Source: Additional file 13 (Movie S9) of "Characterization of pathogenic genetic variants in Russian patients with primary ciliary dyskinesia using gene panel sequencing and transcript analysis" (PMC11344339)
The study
The authors examine 21 Russian families diagnosed with primary ciliary dyskinesia, an inherited disorder of motile cilia. They sequence a gene panel, study transcripts of some variants, and film living ciliated airway cells.

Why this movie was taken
It is the high-speed video microscopy record for proband PCD-#09 II1, a 14-year-old boy with two rare missense variants in DNAH11, a dynein axonemal heavy chain gene (p.Arg989Gln and p.Pro942Thr, one from each parent). Respiratory epithelial cells were brushed from the airway (nose or bronchus; which one is not stated for this patient), suspended in 37 °C saline and placed under a coverslip. Phase contrast, 40x objective, no stain or fluorescent marker. The camera was set at 124 frames per second; files were analysed in slow motion, so playback speed is uncertain. The study filmed cilia from the top and from the side; the first and last frames show different views. No scale bar or clock is visible in these frames.

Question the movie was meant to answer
Do the cilia on this patient's cells move, and if so, with what stroke and coordination?

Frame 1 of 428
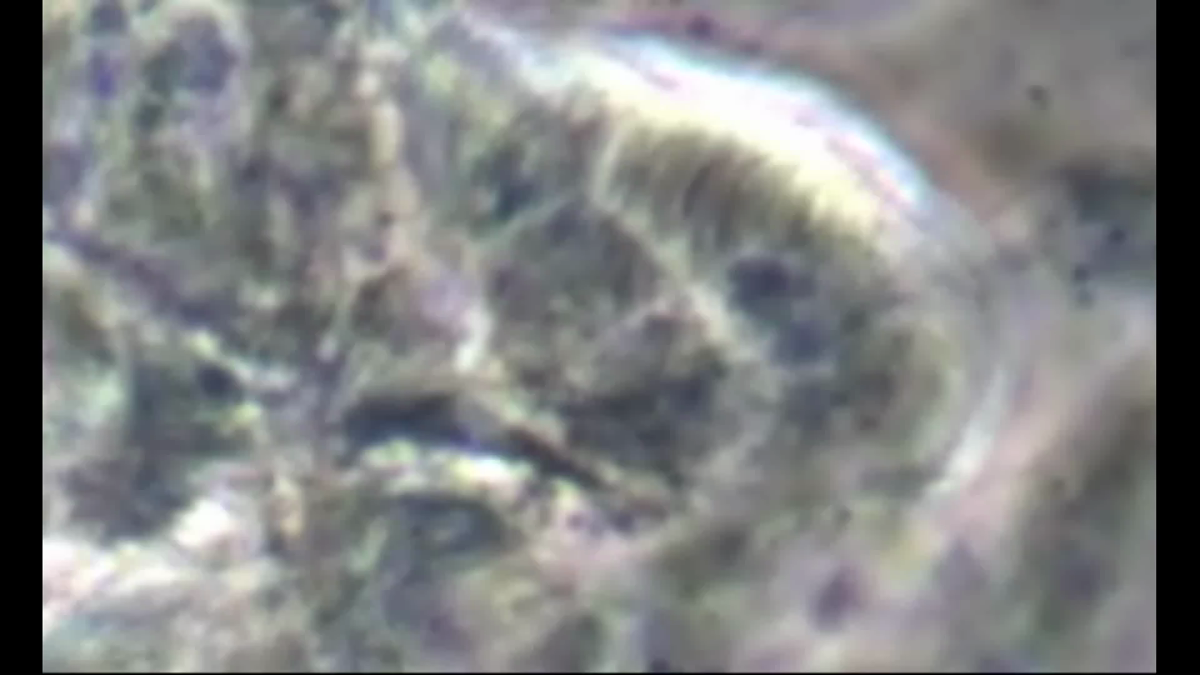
The airway epithelium has been brushed off as a small clump of living cells, and the intact rounded border of this clump is probably its ciliated apical surface in side view. Along that border, fine parallel striations run roughly perpendicular to the surface beneath a bright rim. They fit closely packed cilia or their rooted bases, though the phase halo hides where cell ends and cilium begins. Granular cell bodies lie behind, with pale lines between some of them that are probably cell borders.

In healthy airway, each multiciliated cell carries a couple of hundred cilia. Dynein arms use ATP to slide neighbouring axonemal microtubule doublets, and the axoneme turns sliding into bending: a stiff forward stroke, a curved recovery, and waves across neighbours that move mucus. DNAH11 is an outer-arm motor heavy chain of the proximal cilium. Both of this boy's substitutions fall in its N-terminal tail, which helps anchor and assemble the motor, so they might weaken it without abolishing it. In other patients, DNAH11 loss often leaves normal-looking axonemes with stiff, shallow, sometimes rapid beating, or little movement.

Here the cells still hold together and the striations look orderly, so cilia are probably present. One frame cannot show whether they beat; later frames must test that.

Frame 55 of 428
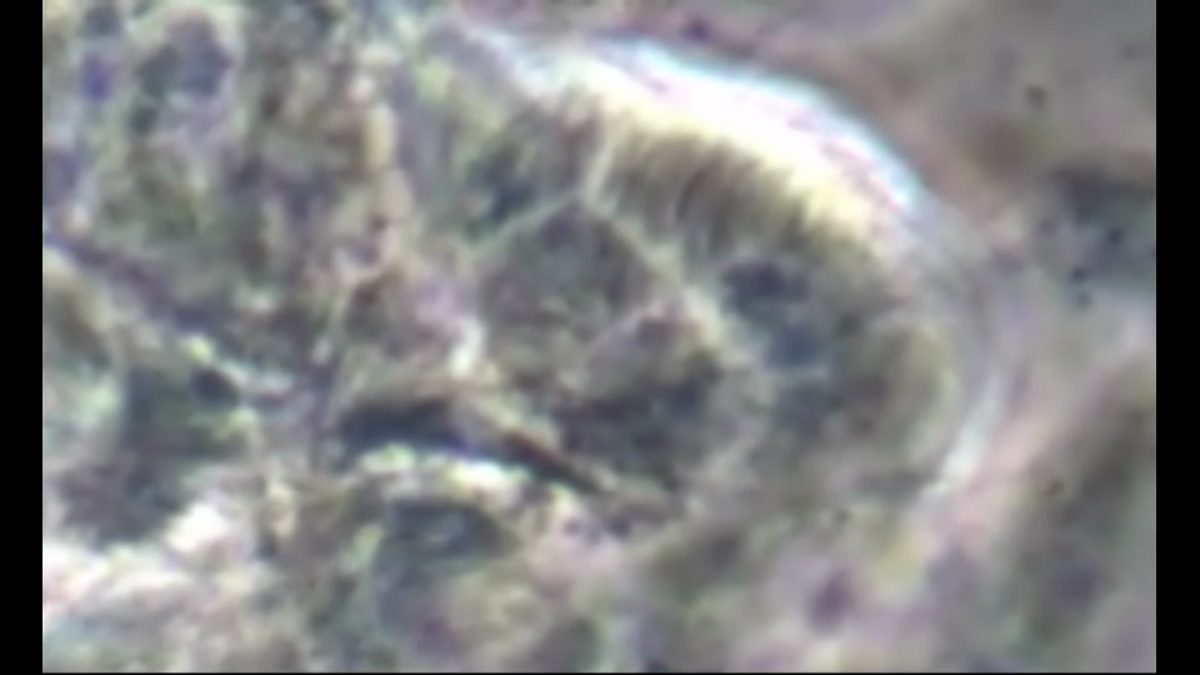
The ciliated border shows no resolvable beat over this interval. Its striations keep the same spacing and lean, and the rim keeps its outline, with no stroke, recovery bend or travelling wave in any intermediate image. The whole clump creeps slightly, and specks in the fluid creep the same way but less far, so no cilia-driven flow is evident.

Other cells in the clump do move. Deeper in, beside the dark cleft, a small anchored patch goes once through a cycle: its pale streaks and bright spot fade quickly, then return slowly to their starting form. The cell just inside the striated border also shimmers over its whole face in a much faster, regular rhythm, as does another cell farther back. Beating cilia seen from above would do this.

Many images here are repeats. If each new one is a single camera frame, the interval lasts only about 0.15 s, and the patch beats about 7 times per second. The fastest shimmer would then exceed 50 per second, implausible for airway cilia, which average about 10 in healthy children (PMC7545929). Camera frames have probably been skipped, so these rates are not reliable. The border cilia look immotile or barely bending, but one short interval cannot prove it.

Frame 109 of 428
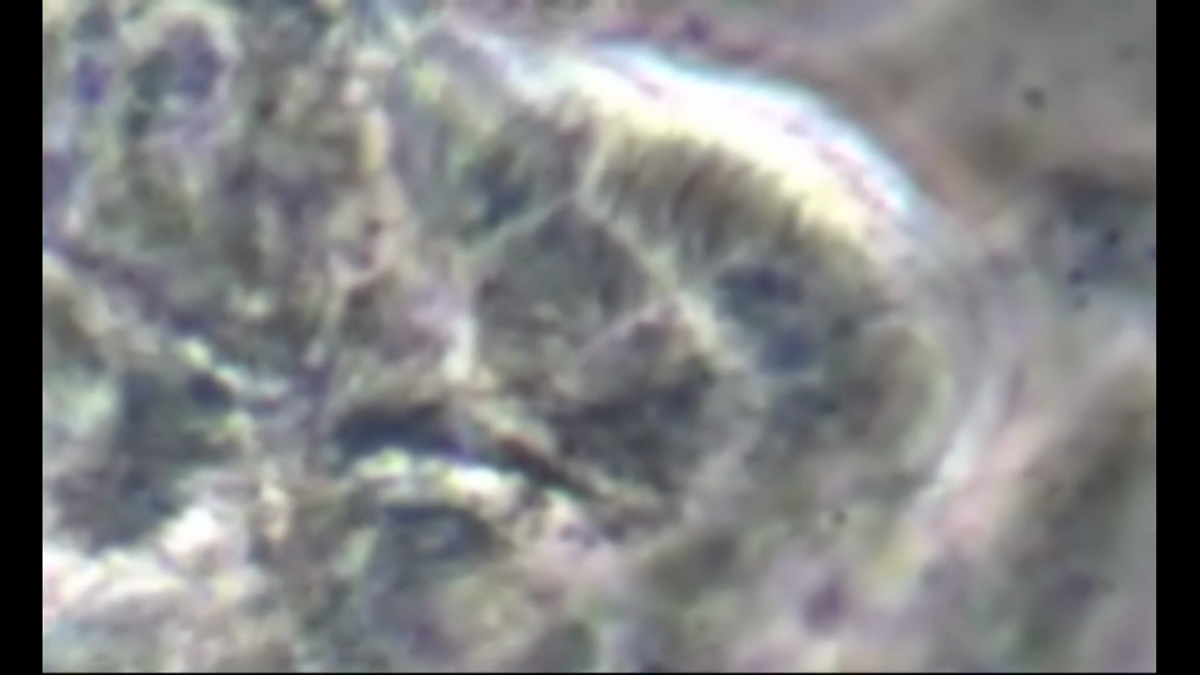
The cilia-like striations along the clump's border still make no resolvable stroke. They keep their spacing and lean, and the rim holds its outline. Specks in the fluid creep only in the direction of the slowly slipping clump, so they report no pumping. If each new image is one camera frame, the stillness spans about 0.3 s; skipped frames would make it longer.

The small patch beside the dark cleft repeats its cycle. Its pale streaks and bright spot fade, reappear and return to nearly the same shape, while the cell bodies just above stay fixed. The fade takes only three or four new images and the recovery about ten, an asymmetry that would fit a faster and a slower half of a ciliary beat, although which is the forward stroke cannot be read. A second cycle of the same length and form favours a few cilia beating in place over a loosely tethered fragment jiggling in the fluid.

The cell just inside the still border keeps its faster shimmer at an unchanged rhythm. The quiet border therefore does not stand for the whole clump: neighbouring cells differ, and at least two sites keep working dynein motors.

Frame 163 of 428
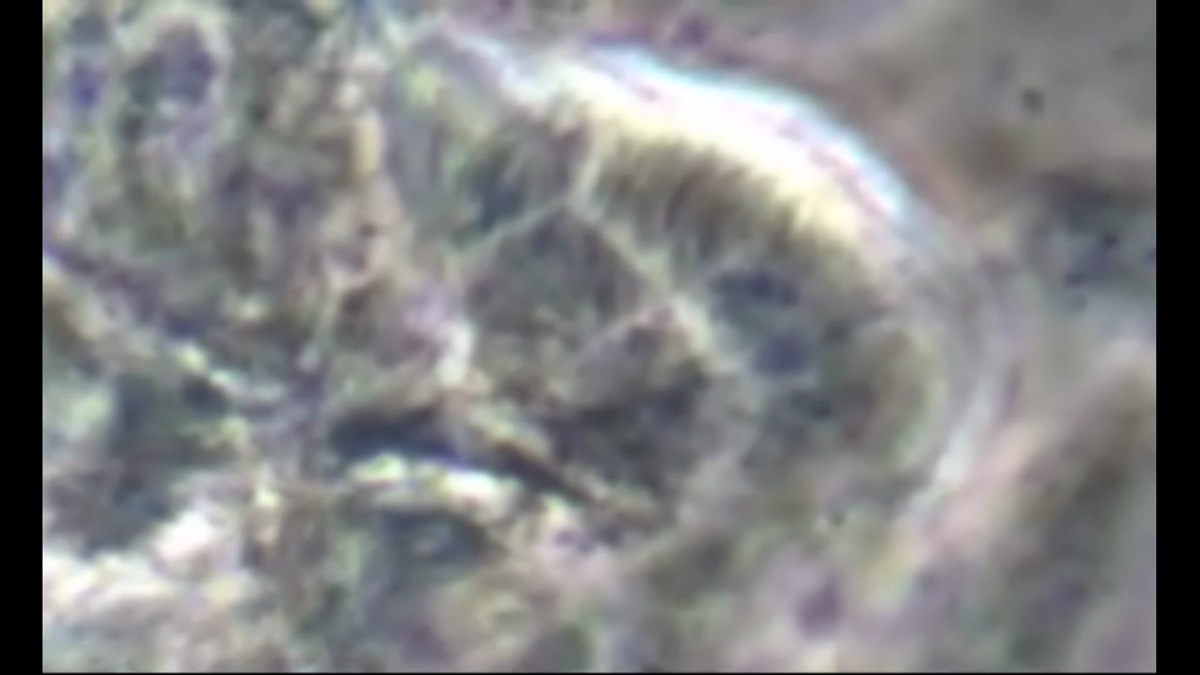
The cilia-like striations along the clump's border still show no stroke, recovery bend or wave passing between neighbours. Their spacing and lean hold, apart from a slow slip shared with the nearby cell bodies, so nothing suggests active bending. Counting only new images, the stillness reaches at least 0.44 s at camera rate. An ordinary pause is not excluded, nor is a shallow quiver inside the bright halo.

The small patch beside the cleft goes through a third cycle of the same length. Its pale streaks curve, narrow and fade in the same place, then recover, while the bright edge of the cleft stays put. Three matching repeats make image flicker or random jostling weak explanations, and an anchored group of cilia driven by working dynein the better one. A passive strand shaken by beating neighbours is still possible.

The cell inside the border and the one farther back keep shimmering, each at its own faster rhythm. Cilia on these cells therefore do not share one beat, which is unlike the common timing that lets healthy epithelium move mucus, although out-of-focus cells seen from above do not show a wave well.

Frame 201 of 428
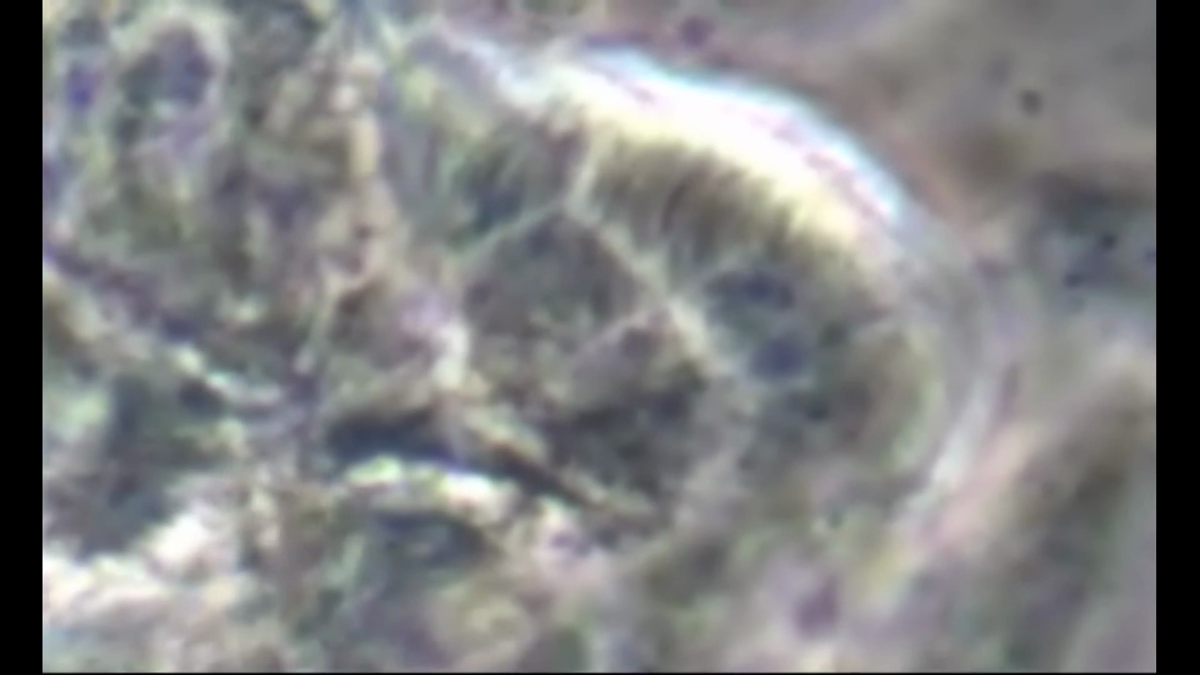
The cilia-like structures along the border remain still, and the case for immotility there is now stronger. Their striations keep the same spacing and lean through every new image of this clip, with no rhythmic bending and no wave between neighbours. The same clip does reveal beating elsewhere, so a sizeable stroke here should have shown. A shallow quiver, or movement of tips hidden in the overexposed rim, remains possible. The record is short, about 0.5 s at camera rate, or longer if frames were skipped.

The small patch beside the cleft keeps beating. Its bright spot sharpens and fades, the streak beside it brightens, and then both recover, most of a fourth cycle with the usual length. Such regularity argues for sustained beating by a few cilia. The cell inside the border also continues its faster shimmer.

Dynein is thus working in some cells of this clump while their neighbour stays quiet. Weakened DNAH11 motors could leave activity this uneven, but so could local brushing damage: even in healthy children about a fifth of brushed edges beat abnormally, and some are static (PMC7545929).

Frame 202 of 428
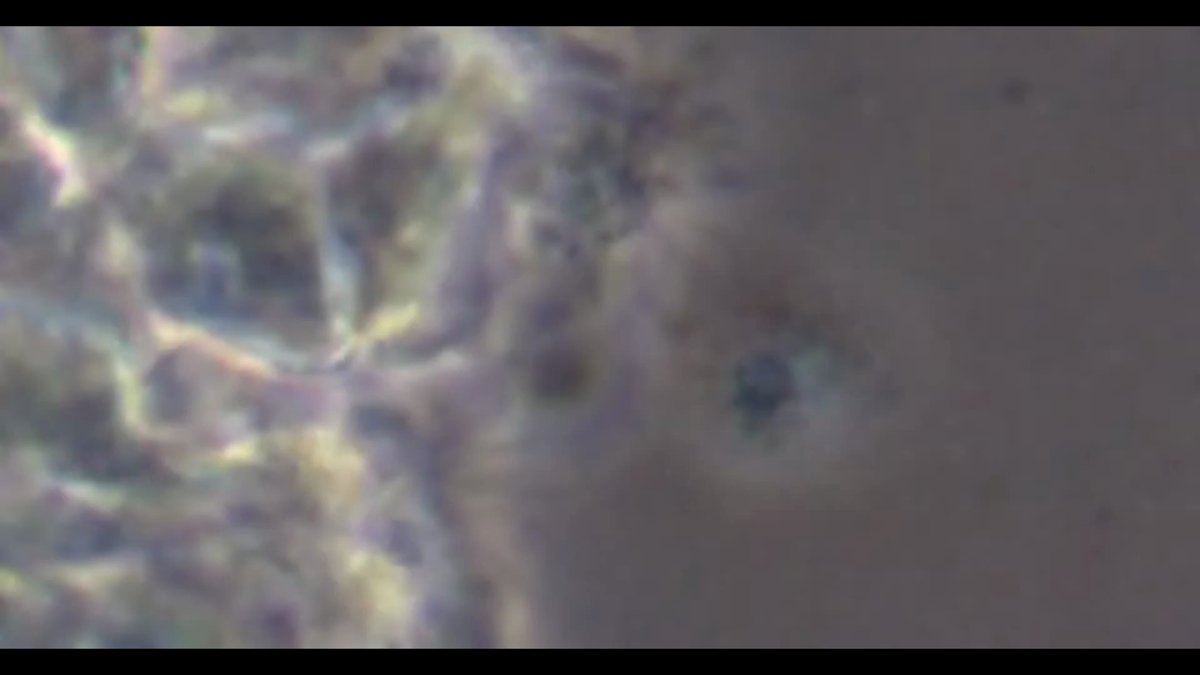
The recording has cut to a different part of the sample, so nothing between these two frames is a cell response, and the stillness clock restarts here. This second clump gives an independent test of whether immotility extends beyond the first border.

Here the epithelial cells still adhere in a sheet, their angular bodies packed against one another and outlined by bright lines that are probably cell borders seen partly from above. The clump ends in a soft, granular margin facing open fluid. No row of cilia-like striations can be made out there: cilia may point toward the viewer, lie out of focus, or be absent from these cells.

A small dark-cored body with a pale halo, perhaps a shed cell or debris, lies in the fluid just beyond the margin. If it is free, beating cilia nearby should make it drift, rock or spin. One frame cannot show whether they do.

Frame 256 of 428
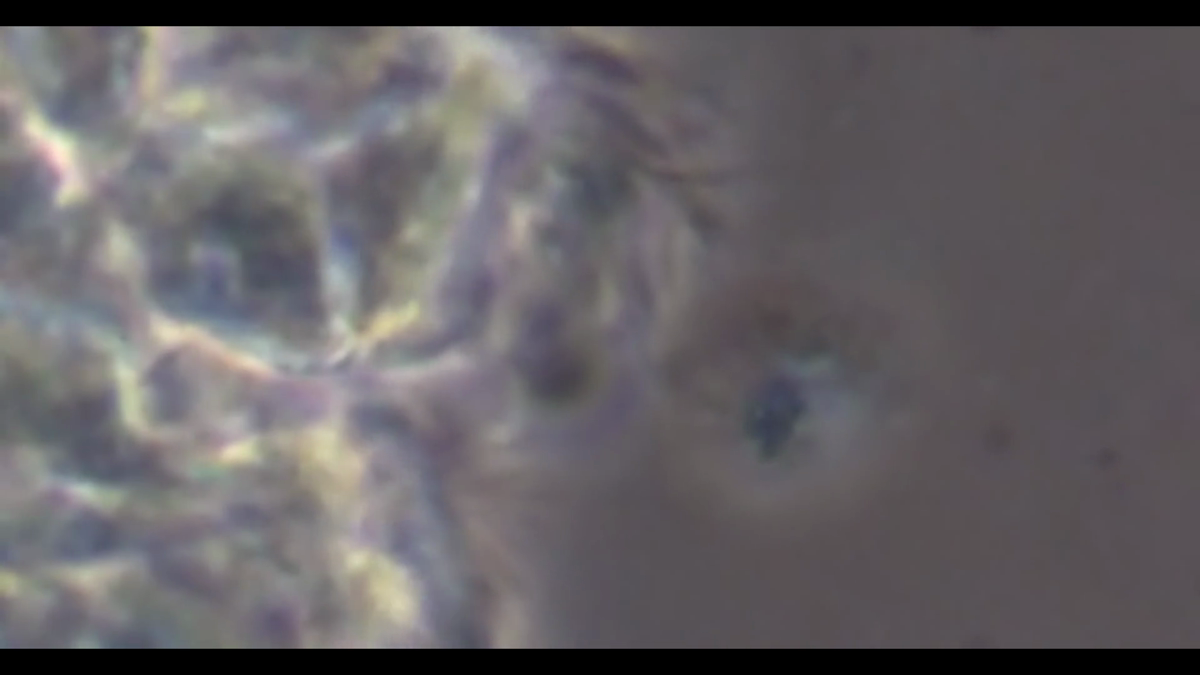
Cilia on this second clump move, and they do so at very different speeds on neighbouring cells. On the outer cell, a granular patch resolves into fine dark projections, probably ciliary tips or small bundles first seen nearly end-on. They swing toward the free-floating body and lengthen into curved strands, while the cell borders behind them keep their places. These moments span about 0.36 s at camera rate and the swing is not finished, which is very slow for airway cilia at 37 °C. Nearly every camera frame appears to be present here, and each shows only a small advance, so the slowness is not a sampling illusion.

The surface just behind the projections flickers regularly at about 13.6 per second, and the soft margin farther along the clump, past the dark inclusion, quivers at about 19 per second. Both are probably cilia beating out of focus. Their speed is ordinary to fast for airway, so these cells are alive and powered.

The halo-ringed body is carried in the direction of the slow swing, whereas distant specks drift steadily the opposite way. Local pushing by the outer cell fits this better than bulk drift, though a tether between body and cell could too.

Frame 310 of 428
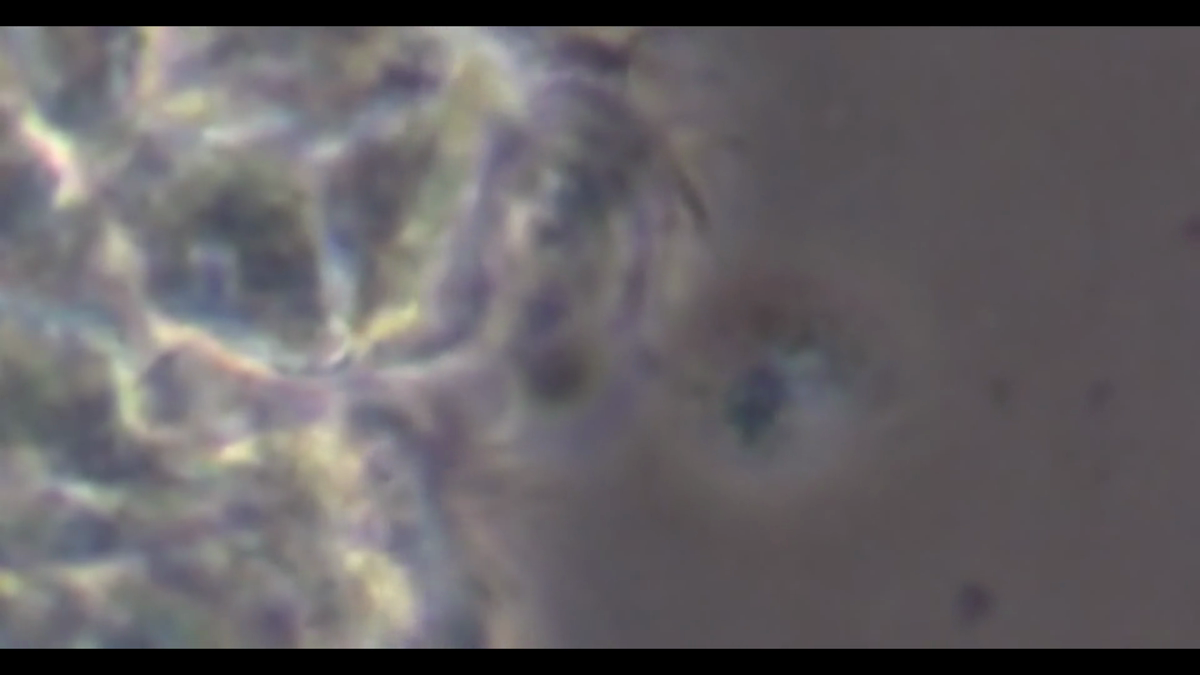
The cilia on the outer cell finish their slow sweep and begin to return. The projections, splayed outward at first, swing down toward the cell's flank, then thin and fade against it. By the end, a nearly straight dark strand stands out again at the margin, more steeply inclined than before, and may be a cilium or bundle starting back or a neighbour coming into focus. The cell borders keep their places, so bending by dynein is the better explanation, although a passive tethered strand is not excluded. This last part of the sweep takes about 0.3 s at camera rate.

The surface behind the projections and the margin farther along keep beating near 14 and 19 per second, several full cycles while the outer cell makes part of one. The slow cell is therefore not simply in a dead or chilled sample; something local slows it or disables its normal beat.

Distant specks continue their slow, steady drift against the sweep. The halo-ringed body turns back early, before the cilia reach the flank, and returns almost to where it started. Whatever pushed it has gained no net transport. No wave can be read between the projections.

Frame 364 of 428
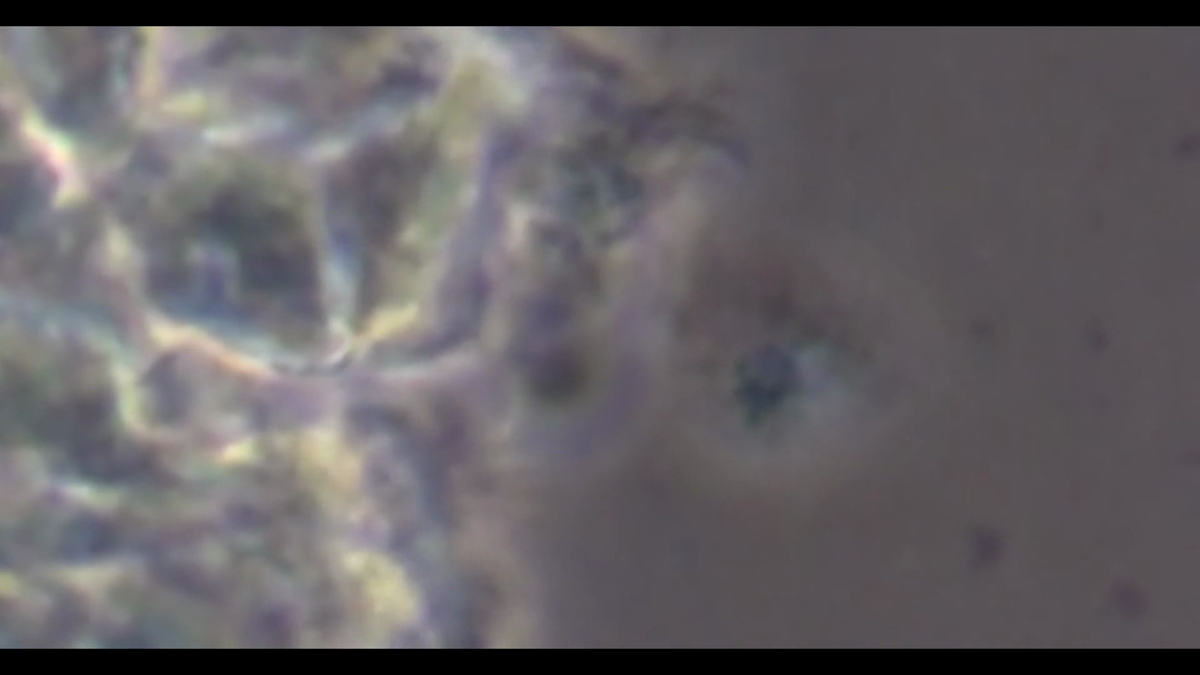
The cilia on the outer cell now complete the return that was only partial before, so their motion is a repeated to-and-fro swing. The straight strand near the flank draws back and blurs, the flank streaks fade, and several dark projections then spread outward near the cell's upper edge. By the end, their tips curve toward the free body. The cell borders and dark inclusion stay in place, so axonemal bending by residual dynein activity gains support over a passive strand, though individual cilia cannot be followed throughout.

At camera rate the return takes about 0.36 s, shorter than the preceding sweep, whose visible part lasted roughly 0.65 s. A whole cycle therefore takes about a second. Faster beating continues behind the projections and at the margin farther along, at unchanged and unequal rates, so the three sites are not tied to one rhythm.

Distant specks keep drifting the same way, now with the swing rather than against it. Their pace does not follow the cilia, which fits bulk flow. The halo-ringed body creeps only a little farther back, then stops. The projections remain splayed, with no readable wave between them.

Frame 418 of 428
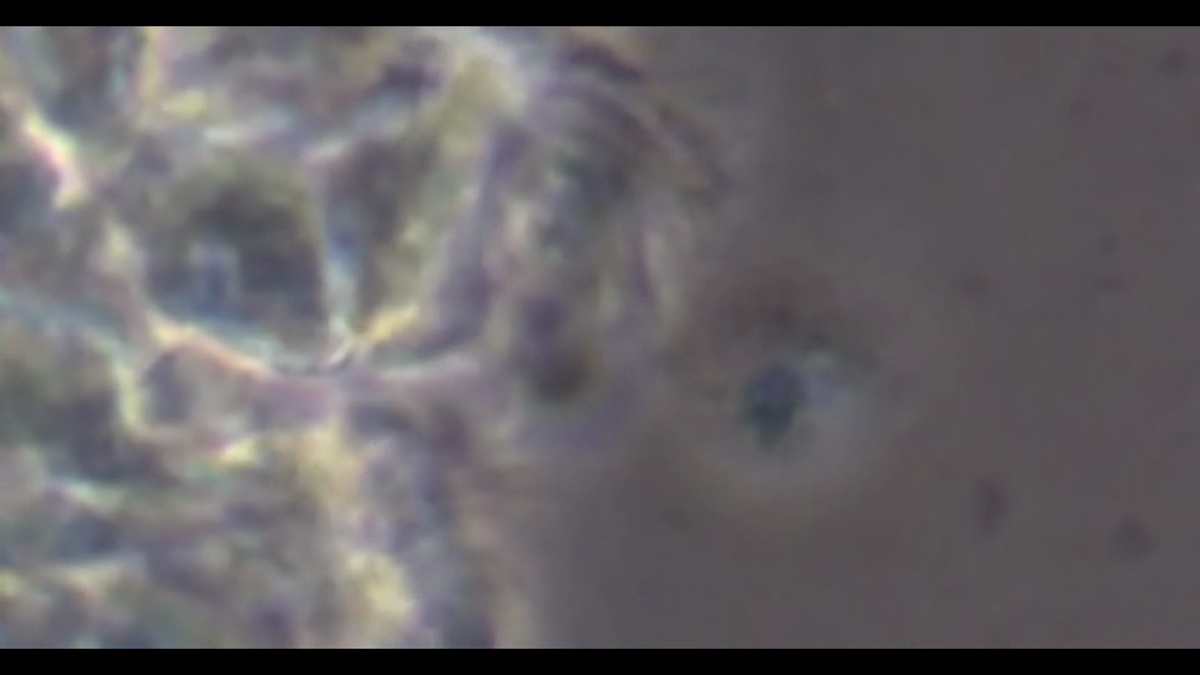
The outer cell's cilia begin another sweep, so the to-and-fro swing repeats. The curved tips seen in the previous note were not yet the full sweep: they first bunch into a short, dark tuft near the upper edge, the tuft reaches outward, and in the last third it bends toward the free body as several roughly parallel, curved strands. Pale streaks reappear along the flank. Return to a recurring posture beside fixed cell borders favours dynein-driven bending over a loose strand. Postures match those about 1.06 s earlier at camera rate, or 0.94 cycles per second, roughly a tenth of the healthy average in children (PMC7545929).

The halo-ringed body again moves in the sweep's direction, gradually through most of the interval, while distant specks drift steadily the other way. Body and cilia thus repeat together, which supports local pushing or a tether to the moving cilia, but a reciprocal movement gives no useful transport. The surface just behind still beats near 14 per second and the margin farther along near 19. The parallel strands hint at shared orientation within the outer cell, but its beat is not shared with its neighbours.

